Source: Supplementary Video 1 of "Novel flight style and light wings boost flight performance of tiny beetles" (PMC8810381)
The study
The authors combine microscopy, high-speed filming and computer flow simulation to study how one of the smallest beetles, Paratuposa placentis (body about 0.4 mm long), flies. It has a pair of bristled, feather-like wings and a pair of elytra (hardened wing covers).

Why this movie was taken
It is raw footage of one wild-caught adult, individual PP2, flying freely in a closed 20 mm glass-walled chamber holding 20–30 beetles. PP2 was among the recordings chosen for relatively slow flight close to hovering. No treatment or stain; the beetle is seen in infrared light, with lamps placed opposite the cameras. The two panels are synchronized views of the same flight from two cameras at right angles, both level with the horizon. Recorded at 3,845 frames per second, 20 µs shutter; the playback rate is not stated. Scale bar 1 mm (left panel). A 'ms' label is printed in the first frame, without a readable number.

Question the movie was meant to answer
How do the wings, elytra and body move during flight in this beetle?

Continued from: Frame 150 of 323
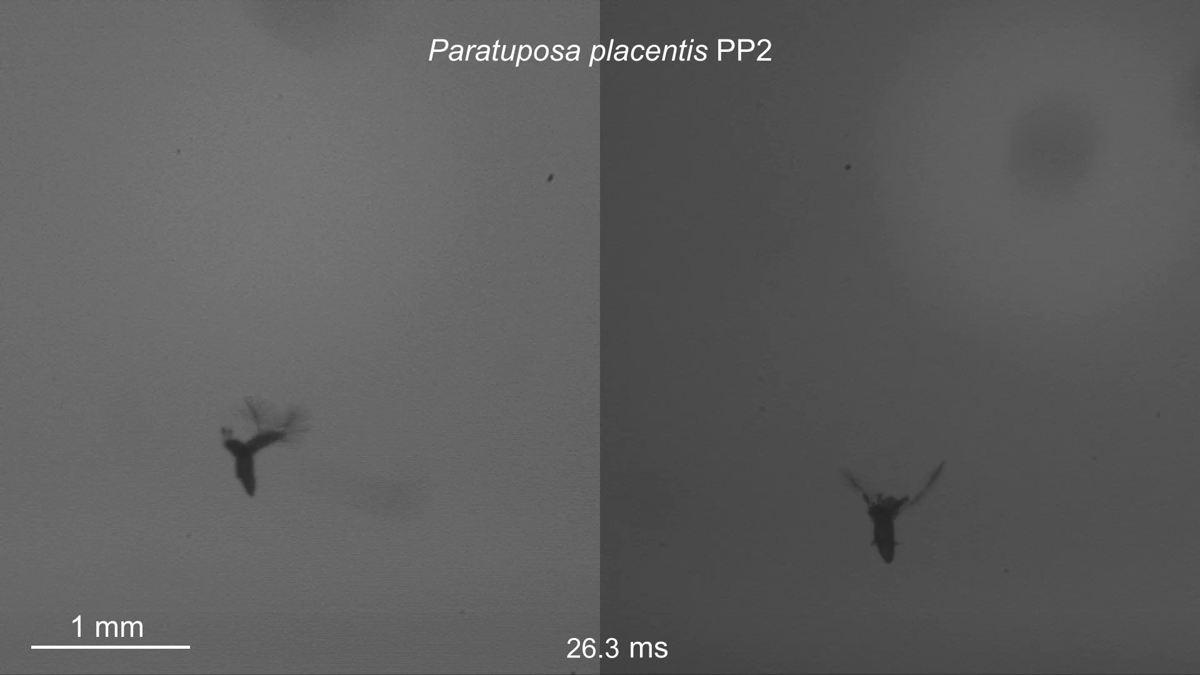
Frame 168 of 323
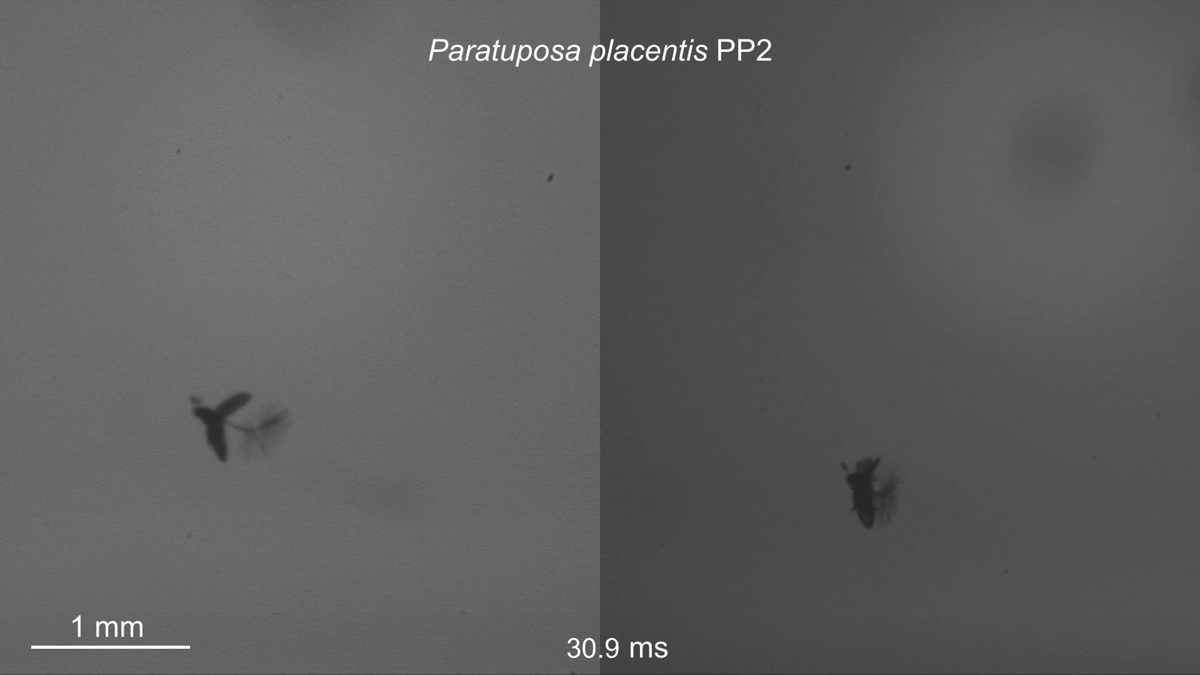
The beetle links a ventral power stroke to a dorsal one, with the same V and flat postures recurring about 5.7 ms after the last beat. The wings are low on the belly side by 27 ms, rise steeply through a V at 28.6 ms, lie flat at 29.4 ms and are low behind the back by 30.2 ms. At both low turning points, around 27.8 and 30.2–30.9 ms, the bristled fans overlap in both views. The wings therefore probably come close together at each reversal, unless the body hides one, which would extend the drag-sparing pairing I suggested for the dorsal rise.

The elytra nearly close by 27.8 ms, then swing open to about 70–75° by 29.4 ms. The trunk, having pitched head-up by about 20°, holds almost steady through that opening and tips back by about 25° only afterwards, again fitting counter-rotation. The trunk climbs about 0.2 mm, slowing to about 0.025 m/s as the wings rise and moving at 0.05–0.07 m/s with each descent, so both descents probably support weight.

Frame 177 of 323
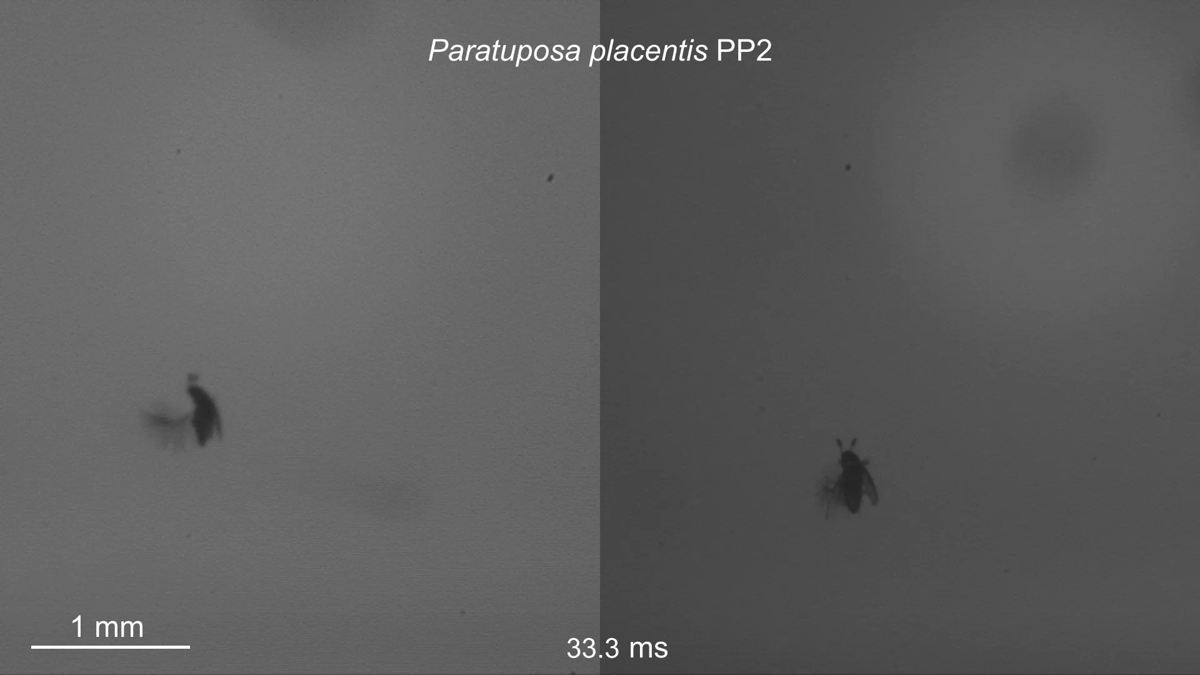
The beetle makes its next ventral half-beat, and most of its upward gain accompanies the wings' descent. The bristled fans rise steeply behind the back until 31.7 ms, form the overhead V at 32.2 ms (5.9 ms after the last), lie flat at 32.5 ms and are already low ventrally by 32.8 ms. The body climbs about 0.1 mm, moving noticeably faster after the V than during the rise. This fits broadside drag supporting weight and a cheaper edge-first recovery, although momentum from the earlier dorsal descent could blur the timing.

The elytra stay near 100° from the abdomen through 31.7 ms, then fold to about 75–80° at the V, 55° when the wings are flat and 10–20° by 33.3 ms. This closure starts before the V rather than after it. The trunk starts turning head-up at about the same time and keeps turning through the wings' fast crossing, by roughly 20° in all. In this half-beat, therefore, the closing elytra do not hold the trunk still while both pairs move. They may limit a larger recoil, and upward drag on the ventral wings probably adds to the same turn.

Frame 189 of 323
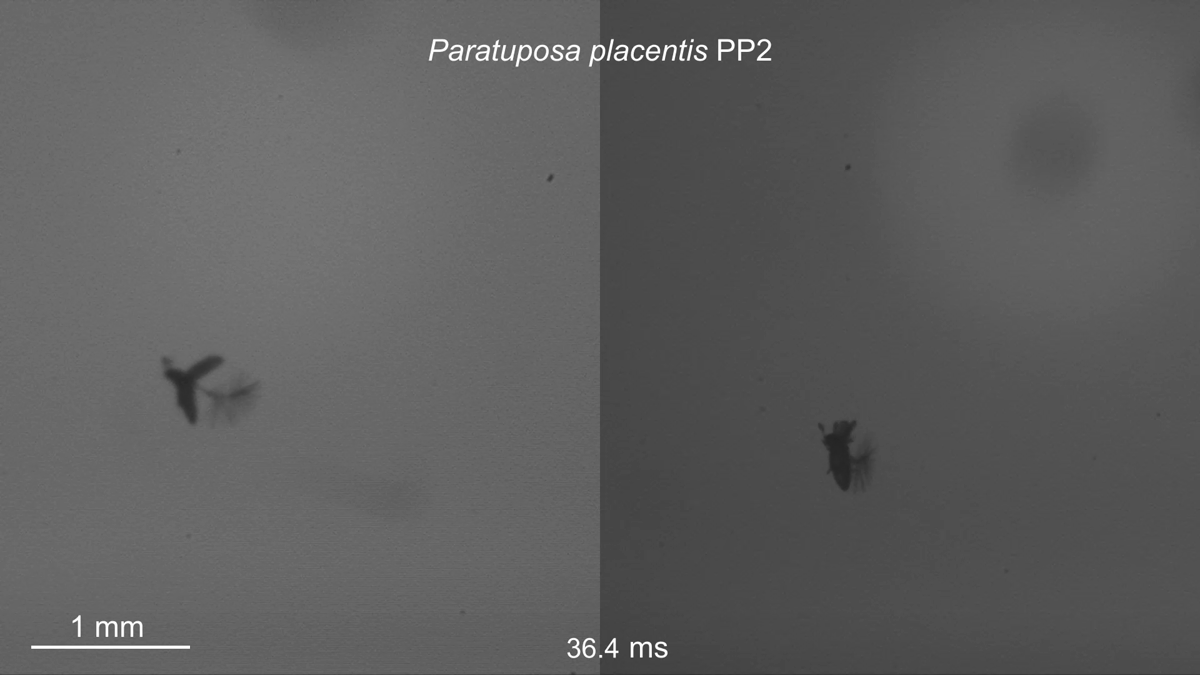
The beetle makes another dorsal power stroke, and its descent gives a rough check on how viscous that stroke is. The bristled wings rise steeply on the ventral side until 34.3 ms, spread into the overhead V by 34.9 ms, and lie low behind the back, thin in side view, by 35.4 ms. Their tips drop about 0.4 mm in that last 0.5 ms, nearly 1 m/s. With a fringed blade roughly 0.2–0.3 mm wide, this gives a Reynolds number near 10–20, where viscous drag should contribute strongly to the force. By 35.9–36.4 ms the fans turn broad side into view and largely overlap in both views, again suggesting close pairing at the reversal.

The elytra open from about 15° to 35° during the rise, then to about 80–90° as the wings cross, slowing near 100°. The trunk tips head-down by about 20°, mostly after 35.4 ms, repeating the delayed recoil of the dorsal half-beat. It climbs about 0.14 mm, near 0.035 m/s during the rise and about 0.055 m/s once the wings descend, so momentum probably carries it through recovery and the descent restores the lost speed.

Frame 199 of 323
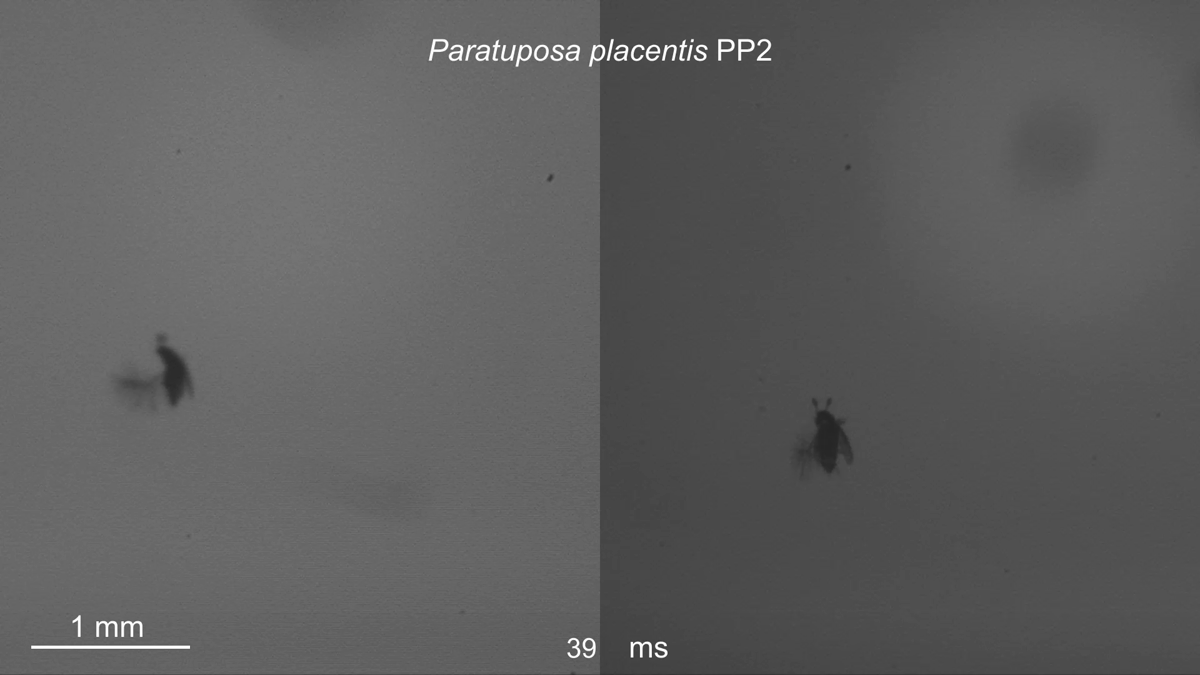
The beetle makes another ventral half-beat at the established rhythm: its wings rise steeply behind the back, spread into an overhead V near 37.7 ms, and lie flat at 38.2 ms, about 5.7 ms after the last flat posture. By 39 ms the fans turn broad side into view with little further travel, presumably set edge-first for the next rise.

The elytra stay near 95–100° through 37.7 ms, then fold to about 60° at 38.2 ms, 45° at 38.5 ms and 10–15° by 39 ms. The trunk turns head-up by roughly 20°, starting near 37.4 ms and running through the wings' descent and the elytral closure, in the same sense as the closing elytra. While the elytra speed up they should push the trunk the other way, so the early part of the turn needs another cause, probably upward drag on the descending ventral wings or the wings' own recoil. As the elytra brake, they should pass their rotation to the trunk and could add to the later part.

The trunk climbs about 0.12 mm, faster with the descent (about 0.06 m/s) than with the rise (under 0.04 m/s), and drifts slightly ventrally.

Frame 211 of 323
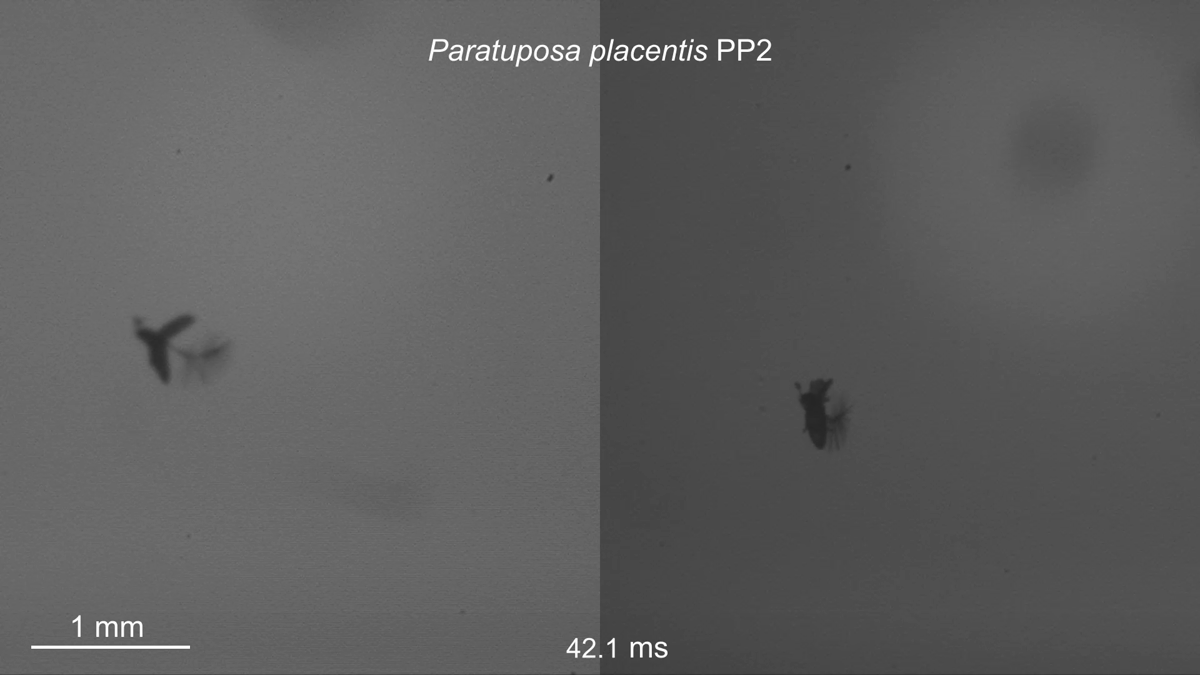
The beetle makes another dorsal power stroke, on schedule: its wings rise steeply ventrally, form the overhead V at 40.6 ms and lie low and flat by 41.1 ms, each about 5.7 ms after the last. At 41.1 ms the wings spread widely to either side of the trunk, yet by 41.6 ms their fans largely overlap behind it with the broad side in view. They therefore probably sweep inward while twisting into the edge-first setting, so part of the reversal is lateral. In other tiny insects, wings brought together this way squeeze out the air between them.

The elytra open from about 15° to 60° by the V and 80–85° when the wings are flat, then add only 15–20°. The trunk, nearly steady until then, tips head-down by roughly 20°. It turns in the same sense as the slowing elytra, so braking elytra could contribute to the tilt alongside upward drag on the wings behind the back. The climb, about 0.13 mm, again quickens from about 0.035 m/s in the rise to 0.05 m/s in the descent.

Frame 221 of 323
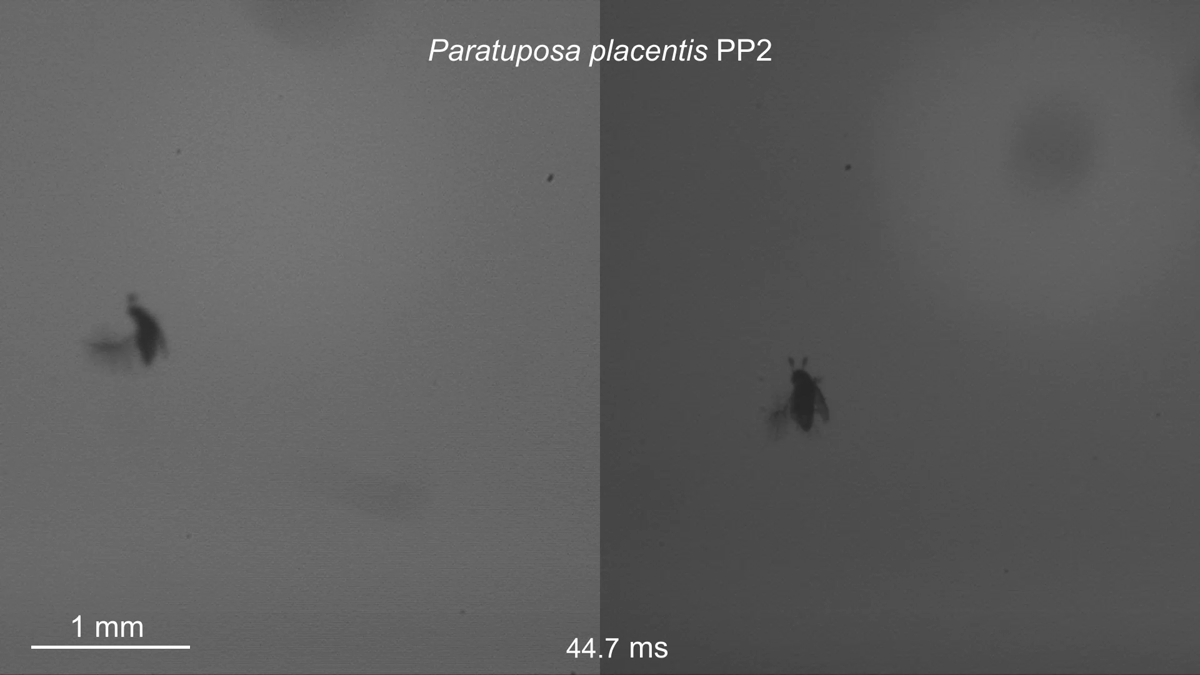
The beetle makes another ventral half-beat on the same motor rhythm. The bristled wings rise steeply behind the back until 42.9 ms, form the overhead V at 43.4 ms and flatten at 44 ms, each posture about 5.7 ms after its last appearance. At 44 ms the wings spread to both sides of the trunk, but by 44.7 ms their fans appear together on the belly side, already turning broad side into view. The ventral reversal therefore probably also includes an inward sweep combined with twisting, as at the dorsal reversal, though the trunk could hide part of a wing.

The elytra stay near 95–100° through the V, then fold to about 65–70° at 44 ms, 45–50° at 44.2 ms and 15–20° by 44.7 ms. The trunk tips slightly head-down during the rise, then about 15° head-up, gradually from the V onward. Its rotation thus overlaps elytral closure, as in earlier ventral half-beats, whereas the head-down tipping of the dorsal half-beat lags elytral opening. The beetle climbs about 0.1 mm.

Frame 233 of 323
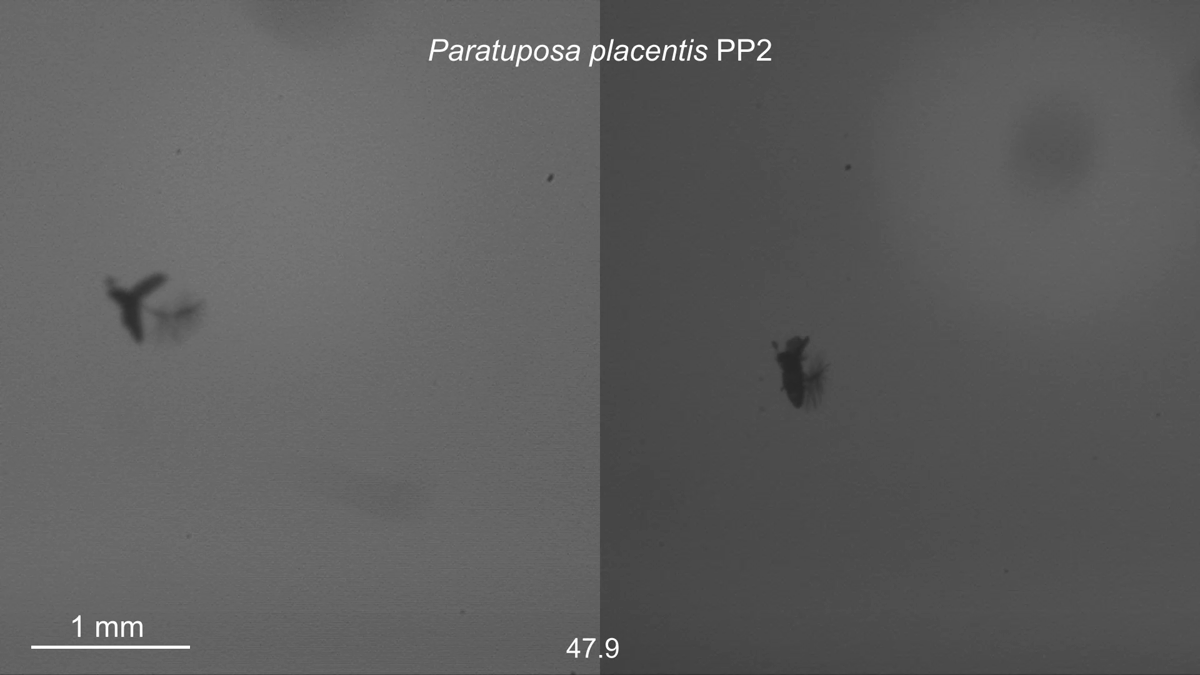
The beetle makes another dorsal power stroke on the same rhythm: its wings rise edge-first on the belly side until 45.8 ms, form the overhead V at 46.3 ms, lie flat behind the back at 46.8 ms, then bring their overlapping, steep fans together by 47.3 ms and begin lifting. V and flat postures recur about 5.7 ms after the last.

The elytra open from about 20° to 35° during the slow rise, then from about 55° at the V to 75° when the wings are flat, roughly 45° per millisecond, and on to about 100°. The trunk changes pitch by only a few degrees until the wings are flat, then tips head-down by about 20° as elytral opening slows. Bristled wings are probably light, so much of this pitching torque may come from air drag rather than wing inertia. Stiff, probably heavier elytra could offset it by accelerating the opposite way.

The beetle climbs about 0.15 mm and drifts ventrally.

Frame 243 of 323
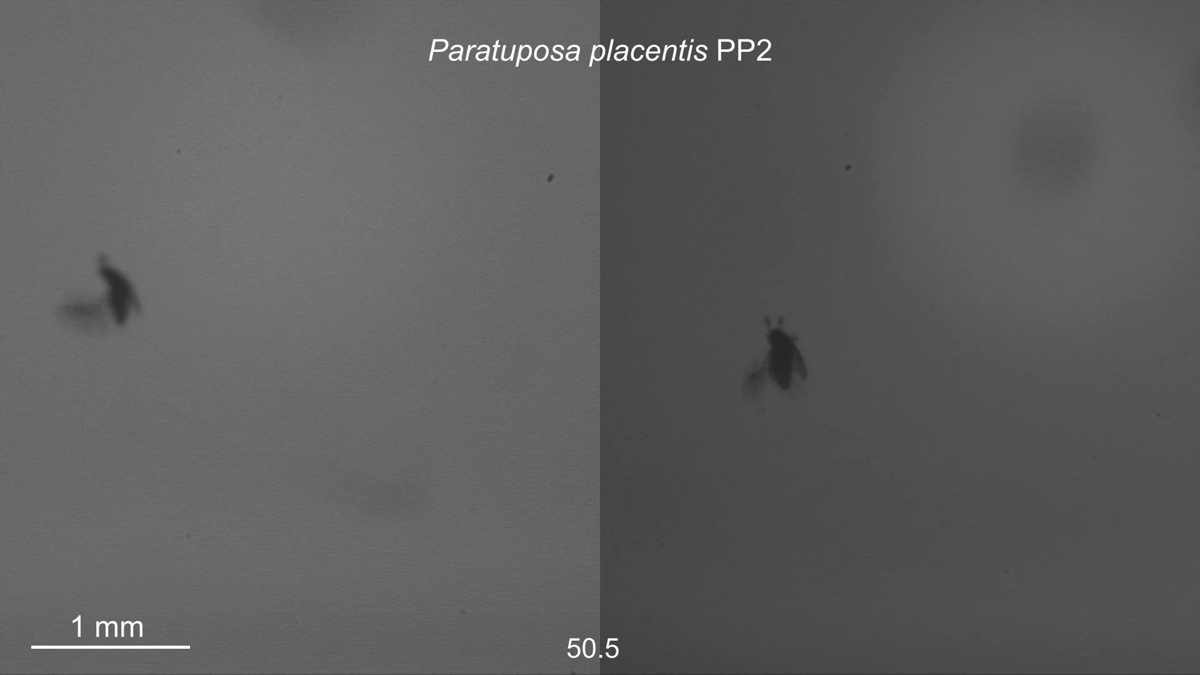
The beetle makes another ventral power stroke, and its elytra now swing fast enough to push on the air themselves. The bristled wings rise edge-first behind the back until 48.6 ms, form the overhead V at 49.2 ms (5.8 ms after the last), and lie low and thin by 49.9 ms. By 50.5 ms their fans again appear together on the belly side, turning broad side into view.

The elytra hold near 100° from the abdomen to the V, then fold to about 70° at 49.7 ms, 50° at 49.9 ms and 20–25° by 50.5 ms. At roughly 0.3 mm long, their tips peak near 0.5 m/s, about half the wing-tip speed estimated earlier. Elytral drag probably therefore accompanies the counterweight effect, pushing up as they close and down as they open, so much of its vertical part may cancel over a beat.

The trunk turns head-up by about 20°, mostly after the V, and climbs about 0.1 mm, roughly twice as fast in the descent as in the rise.

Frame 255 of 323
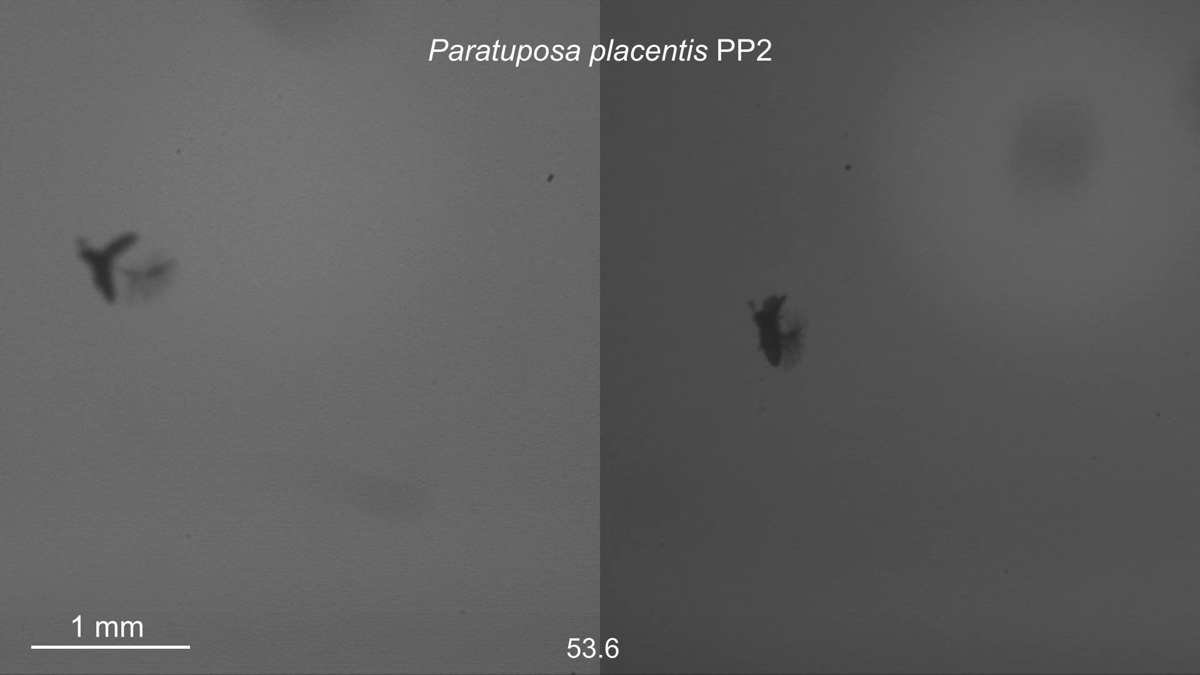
The beetle makes another dorsal power stroke, and the opening elytra also leave space for the wings behind the back. The bristled wings rise edge-first on the belly side, form the overhead V at 52 ms, and spread flat to both sides at 52.5 ms, each 5.7 ms after the last dorsal stroke. By 53.1 ms they have come together in the gap between abdomen and raised elytra, then begin lifting.

The elytra open from about 20° to 50° by the V and 80° when the wings are flat, then slow near 100°. Clearance could explain this opening but not why they nearly close on every ventral stroke, since merely staying open would keep them clear. That full swing still favours counterbalancing, though both roles may coexist.

The trunk varies by only a few degrees until the wings flatten, then tips head-down by about 20°. It climbs about 0.15 mm and drifts ventrally, continuing the ascent.

